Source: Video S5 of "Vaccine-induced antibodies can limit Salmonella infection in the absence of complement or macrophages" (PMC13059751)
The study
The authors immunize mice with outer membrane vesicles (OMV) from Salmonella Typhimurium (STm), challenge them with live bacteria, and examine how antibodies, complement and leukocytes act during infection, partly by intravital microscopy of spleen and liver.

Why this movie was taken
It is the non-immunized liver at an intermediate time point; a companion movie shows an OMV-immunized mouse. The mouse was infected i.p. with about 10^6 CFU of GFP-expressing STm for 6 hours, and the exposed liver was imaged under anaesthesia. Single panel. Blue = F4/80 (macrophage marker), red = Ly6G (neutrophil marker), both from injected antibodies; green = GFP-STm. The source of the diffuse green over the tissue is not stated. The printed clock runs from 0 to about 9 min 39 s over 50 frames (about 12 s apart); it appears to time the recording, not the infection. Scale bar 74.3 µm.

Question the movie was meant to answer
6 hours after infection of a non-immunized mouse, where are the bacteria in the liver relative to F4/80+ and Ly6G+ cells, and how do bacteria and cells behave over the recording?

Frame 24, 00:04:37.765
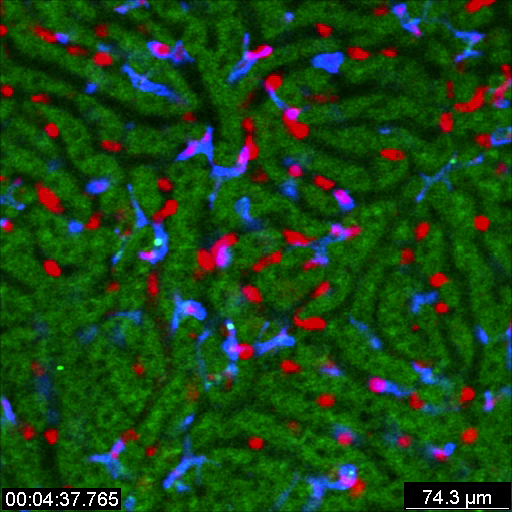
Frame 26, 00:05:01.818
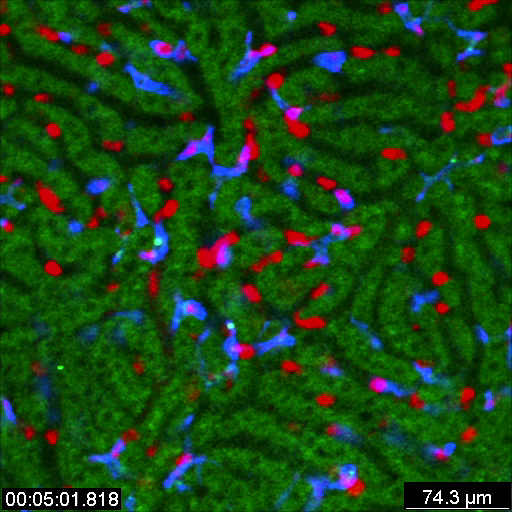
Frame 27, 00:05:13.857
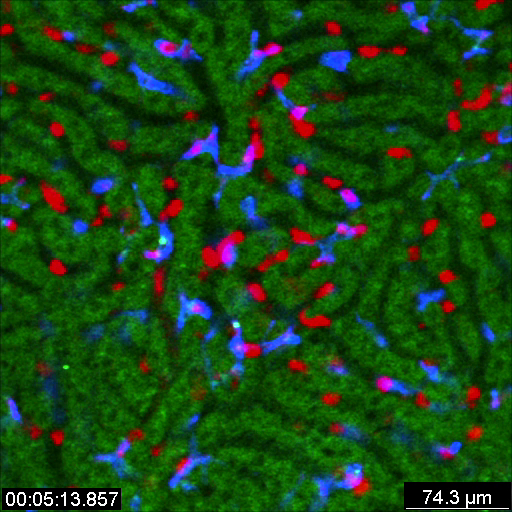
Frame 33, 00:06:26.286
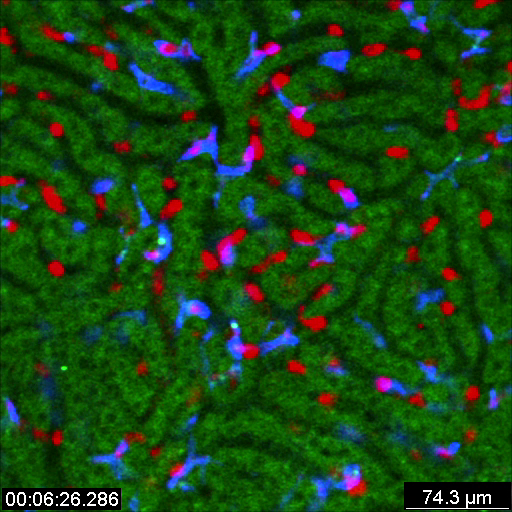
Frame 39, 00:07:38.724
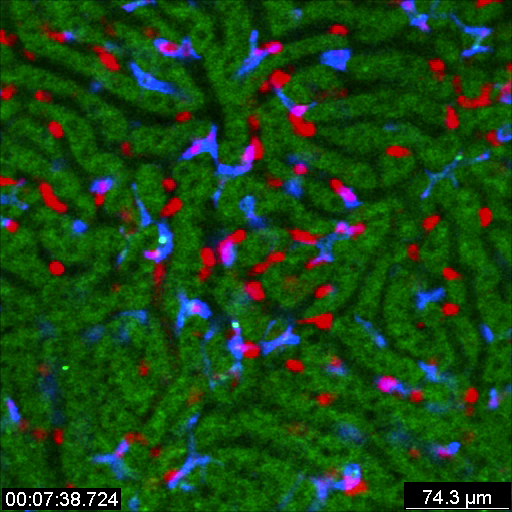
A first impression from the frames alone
Fast neutrophil displacements go outward, in opposite directions, from one sinusoidal convergence. Seen: sinusoids radiate from a dark zone at upper centre. The neutrophil at the Kupffer tip first moves outward about 10–15 µm, then leaves at about 3 µm/s in the same direction, against the tissue drift. On the other side, the linked pair first crawls and then jumps about 20 µm, also away from the convergence. Known: central venules collect converging flow, while inlets distribute it outward. Inference: if these fast steps are flow-driven slips, the convergence is an inflow point, or sinusoidal flow here is locally reversed. If it is a central venule, the cells moved upstream at a speed crawling cannot easily explain. The notes treat slipping as directionless. The sample is only two cells, and the crawling neutrophil at the left moves roughly inward, so slow and fast movements may follow different cues.

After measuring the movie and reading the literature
Some neutrophils slip outward from one sinusoid junction
In one infected mouse liver, three neutrophils in two tiny blood vessels suddenly moved fast away from the junction where those vessels meet, most simply because blood carried them, but flow was not measured and at least one nearby cell did not fit.

What this claim needs most was not available: no tracer shows which way blood runs, and no stain marks the central vein. My substitute, fluorescent bacteria in Video S3, gave no clear direction, so the cause is untested.

What is seen is real. After correction of the uneven drift (residual at most 0.6 px), both displacements reported by the first reader point away from one dark sinusoid junction. The first neutrophil sits at a Kupffer cell's tip until frame 16, hops outward, creeps, then runs from frame 43 to 47 at 3.1, 2.7, 1.85 and 1.8 µm/s along one sinusoid. On the other side, the "linked pair" is one body, then two lobes, then one body again at frame 34, its centre having jumped about 20 µm outward. It may be one stretched cell letting go; two touching cells are not excluded. A third cell travels the first cell's sinusoid outward in frames 28-31, with one faint position.

The count narrows the claim. Within 150 µm of the junction, three of four fast candidates traced by eye go outward, in only two sinusoids. The fourth, frames 10-11, moves partly inward (cosine about -0.36); my first version left it out. Farther away, two of three go inward and one is tangential. Slow movers near the junction are mixed: four outward and five inward of ten, leaving out the two slipping cells.

The best explanation is ordinary: a neutrophil that lets go is carried downstream, and this junction may be a local inflow (about 50%). The speed argues against active crawling; neutrophils moved downstream on ICAM-1 in vitro. Macrophage staining leans the same way: F4/80 area is 0.12-0.16 within 60 µm and about 0.05-0.07 beyond 120 µm, while a dark convergence in S3 is almost free of it, and the periportal side is Kupffer-rich. But the value is below the 95th percentile of random centres, depends on the chosen centre, and is matched lower in the field. Hepatocyte green shows no zonation. Local geometry or a central venule with reversed flow remains possible.

Video S6 shows no convincing matching chain. The source paper uses this field, in Fig. S2, to show bacteria on F4/80+ cells; the passages I read do not discuss neutrophil direction. The nearest paper opened is PMC10651737. What is left as new is three outward slips at one junction, in one mouse: a new case of a known kind. A dextran flow map with glutamine synthetase staining would settle it.

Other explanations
1. Local network geometry, the junction being neither inlet nor outlet and the outward motion of two sinusoids being chance: about 25%. For: only two sinusoids sampled; G, D, E and F do not fit a simple radial map. Against: the two sinusoids carry cells in opposite directions away from it.
2. Central venule with locally reversed flow (anaesthesia, exposed liver, neutrophil plugs): about 20%. For: straight sinusoids radiate from the junction. Against: F4/80+ cells at the junction, unlike S3; outward motion in f28-31 and again in f43-47. No flow data decide this.
3. Active upstream crawling: under 3%. Against: speed, and neutrophils moved downstream on ICAM-1 under flow in vitro (PMC10651737).
4. Drift or different cells replacing one another: drift is excluded at this scale; replacement about 5% for A (single spot at successive positions in one sinusoid), about 15% for B (faint f29), higher for D, F and G, whose links rest on single long steps.
For C, one stretched cell is about 70%; two touching cells are not excluded.

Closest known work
All read as passages, not in full.
Nearest: PMC10651737 (opened): neutrophils move downstream on ICAM-1 under flow in vitro, upstream when Mac-1 is blocked (by one account in it). Same: direction relative to flow. Differs: in vitro, active migration. Left as new: only three fast outward events mapped to one liver junction.
PMC7527534 (opened): liver intravital review; NKT cells crawl without directional bias; dextran shows flow. Differs: no neutrophil slips mapped to a junction.
PMC4330908 (opened): neutrophils adhere in low-flow sinusoids without a required rolling step, then crawl. Differs: no direction.
PMC13171408 (opened): periportal zone Kupffer-rich; sinusoids run toward the central vein. Differs: no imaging of motion.
PMC5958313 (opened): myelomonocytic cells in sinusoids around Listeria foci that exclude blood flow. Differs: foci at day 3.
PMC3932198 (opened): sinusoidal leukocyte velocity, rolling and adhered cells excluded. Differs: free-flowing cells.

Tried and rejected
Whole-frame drift correction (drift is uneven). An 'all fast steps go outward' rule (G, D, E and F do not fit). F4/80 density as proof of an inlet (not above the 95th percentile of random centres, sensitive to the chosen centre). Hepatocyte green as a zonation marker (flat). GFP spots in S3 and S4 as flow tracers (no clear direction). Matching fast chains in S6 (none convincing). I withdraw a sentence of my first version about five unchecked links of the first reader; it had no basis.

